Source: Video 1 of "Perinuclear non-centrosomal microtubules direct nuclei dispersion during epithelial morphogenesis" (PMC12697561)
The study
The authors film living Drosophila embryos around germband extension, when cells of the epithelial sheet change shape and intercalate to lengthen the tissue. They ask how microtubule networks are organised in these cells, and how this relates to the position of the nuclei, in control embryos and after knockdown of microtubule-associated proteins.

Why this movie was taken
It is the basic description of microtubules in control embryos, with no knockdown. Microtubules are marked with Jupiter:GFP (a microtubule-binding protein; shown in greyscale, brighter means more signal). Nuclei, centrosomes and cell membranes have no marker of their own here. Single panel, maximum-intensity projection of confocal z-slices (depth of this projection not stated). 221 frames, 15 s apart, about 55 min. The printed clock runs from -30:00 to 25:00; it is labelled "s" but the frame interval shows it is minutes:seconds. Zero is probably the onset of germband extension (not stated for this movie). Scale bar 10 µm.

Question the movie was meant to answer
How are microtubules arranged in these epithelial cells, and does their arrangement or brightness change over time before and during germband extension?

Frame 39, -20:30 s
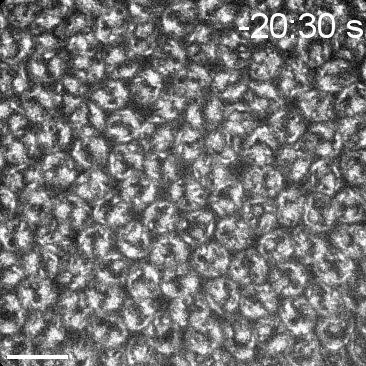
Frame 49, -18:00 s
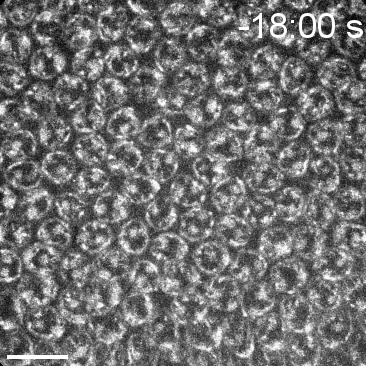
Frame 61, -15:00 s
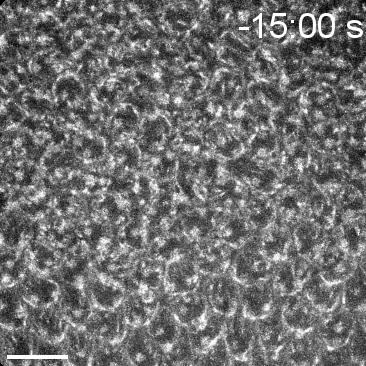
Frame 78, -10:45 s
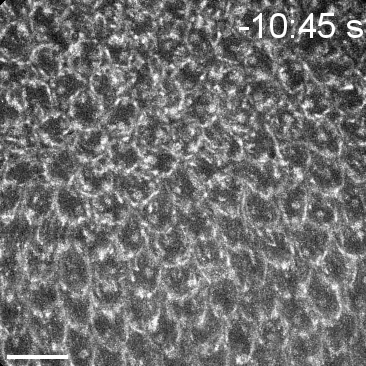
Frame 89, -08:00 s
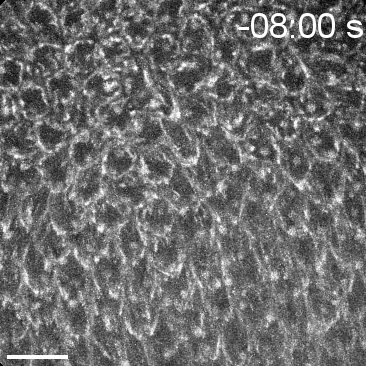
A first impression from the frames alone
The pattern inverts from separate round rings with dark gaps to dark interiors sharing bright borders. Seen: at -19:00 to -18:00 each cell has an almost circular rim and the spaces between cells are dark. By -16:00 the gaps have filled with signal and the rims are broken. From -12:45 to -10:45 the spaces between cells are bright and the interiors dark. The gap filling takes about 1-2 min over much of the field. Inference not made in the notes: the dark gaps may be grooves between dome-shaped apical cell surfaces, and their filling may report the domes flattening as cellularization ends, bringing neighbours' cytoplasm side by side at one level. Known: apical surfaces are bulged and folded during cellularization and smooth later. Alternatives: microtubules moving from the nuclear surface to the lateral cortex, or a focal change. If flattening is right, the ring stage and its loss mark an apical shape change and not cage assembly and disassembly.

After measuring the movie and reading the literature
Gaps between nuclear microtubule cages fill before gastrulation
In one control fly embryo, the dark spaces between ring-like microtubule patterns brighten over about five minutes while the rings widen; the rings match the paper's cages around nuclei, so this is probably part of the known reorganisation or movement of those cages, but without depth slices or other markers the cause is untested.

The tests that would settle the cause, raw slices, a membrane or nuclear marker and a second control embryo, are not available; the control panels in both other movies are this same embryo. What follows is one embryo.

Seen: between about -19 and -11 min separate rings with dark gaps give way to dark interiors in a filled mesh. The band just outside the rim rises by more than 0.10 of local mean in 63 of 86 cells within 23 frames, against 5 of 86 when the same cells are followed backward. Gap points rise in 113 of 120, but 40 of 120 also do so backward, since points picked as dark regress. There is no sudden focus step or splice; slow axial drift is possible.

Two parts of the description fail. It is not a strict inversion: only 32 of 86 cells change from surround darker than centre to surround brighter, the rim stays brighter than the surround in 71 of 86, and motion-corrected frames never become anti-correlated. And it takes about 5.3 min for the average curve, median 3.1 min for a gap, not 1-2. Rings were already widening beforehand (66 of 86 wider, 11 narrower, frames 27 to 45).

The proposed cause takes the rings as domed cell tops. The paper's labelled -20 min panels show such rings around nuclei (Fig. 1A'), and baskets and centrosomes lying under a nearly level, continuous apical layer (Fig. 1A'', a check, judged by eye, one panel). In the one Patronin embryo, with weaker perinuclear microtubules, the surrounds of 74 dark discs are never darker than their interiors at the sampled frames; its depth and stage may differ. Apical membrane flattening at this stage is established (PMC3753550), so a contribution is possible but nothing here shows it.

Inferred: perinuclear baskets widen or are cut at a wider level while microtubules and cytoplasm come to occupy the internuclear space of the projection. The source describes this spreading and dates its beginning to mid-late cellularization; nuclei are also known to move basally then (PMC12324375). Redistribution and axial movement cannot be told apart in a projection of unstated depth. Against a simple version, Fig. 1B' still has dark spaces at the nuclear midplane at time zero, so filling comes partly from other depths, and the paper's quantified apical shift is later.

The reader was right that losing the rings need not be cage disassembly: perinuclear bundles remain at time zero in Fig. 1B'. What is left as new is only the timing of gap filling.

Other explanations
1) Dome flattening closing grooves (the reader's): about 0.15. Needed tests (membrane position, surface height) cannot be run. For: absolute rise in gap signal; apical villous membrane flattens late in cellularization (PMC3753550). Against: rings match perinuclear baskets (Fig. 1A'); Fig. 1A'' at -20 shows a nearly level apical edge with ripples judged by eye at 1.5 um or less and no groove at centrosome or nuclear depth (one panel, staging uncertain); in one Patronin embryo surrounds are 1.01-1.10 of local mean at all sampled frames 1-57 (74 discs), though its depth and stage may differ and its discs were chosen as dark.
2) Slow focal or axial tissue shift alone: about 0.2. For: steady ring widening; tissue drift halts and reverses near frames 45-55; bottom rows lead. Against: no sudden step; deeper single planes in Fig. 1A', B' keep dark gaps.
3) Ventral pull stretching and flattening cells: about 0.04. Bottom rows begin moving near frame 54, but only at 0.1-0.2 um/min then; 0.5-0.8 by frames 89-98. That bottom is ventral is inferred.
4) Rescaling or bleaching: about 0.01.

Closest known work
Nearest: PMC12697561 (source, opened, passages and figures): same baskets and same spread away from nuclei; it measures 0 against 20 min, so only the timing of gap filling between about -19 and -11 min is left as new.
PMC3753550 (opened, passages): apical villous membrane retracts and flattens late in cellularization by tubular endocytosis. Same stage; membrane villi, not microtubules or domed cells.
PMC12324375 (preprint, opened, passages): nuclei move steadily basally during cellularization. A known axial movement that changes what a fixed slab shows; no microtubule gap pattern in the passages read.
PMC11450824 (abstract only): crowded apical nuclei hinder remodelling; background.
Harris and Peifer 2007, cited by the source for baskets and loss of centrosomal contact, was not found and was not read.

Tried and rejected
First ring detection had many duplicates (121 points), replaced by 86 centres. A check returned nothing and was split into checks. Raw grey-level backward control failed to separate directions because early frames are brighter; replaced by local normalisation, where the edge band separates well (63 against 5 of 86) and gap points less well (113 against 40 of 120). Dark-minima follow-up is a weak control. The anti-correlation expected for a literal inversion was not found. Back-tracking late dark interiors is blurred by track error or off-centre selection. Control panels of Videos 2 and 3 rejected as replicates.

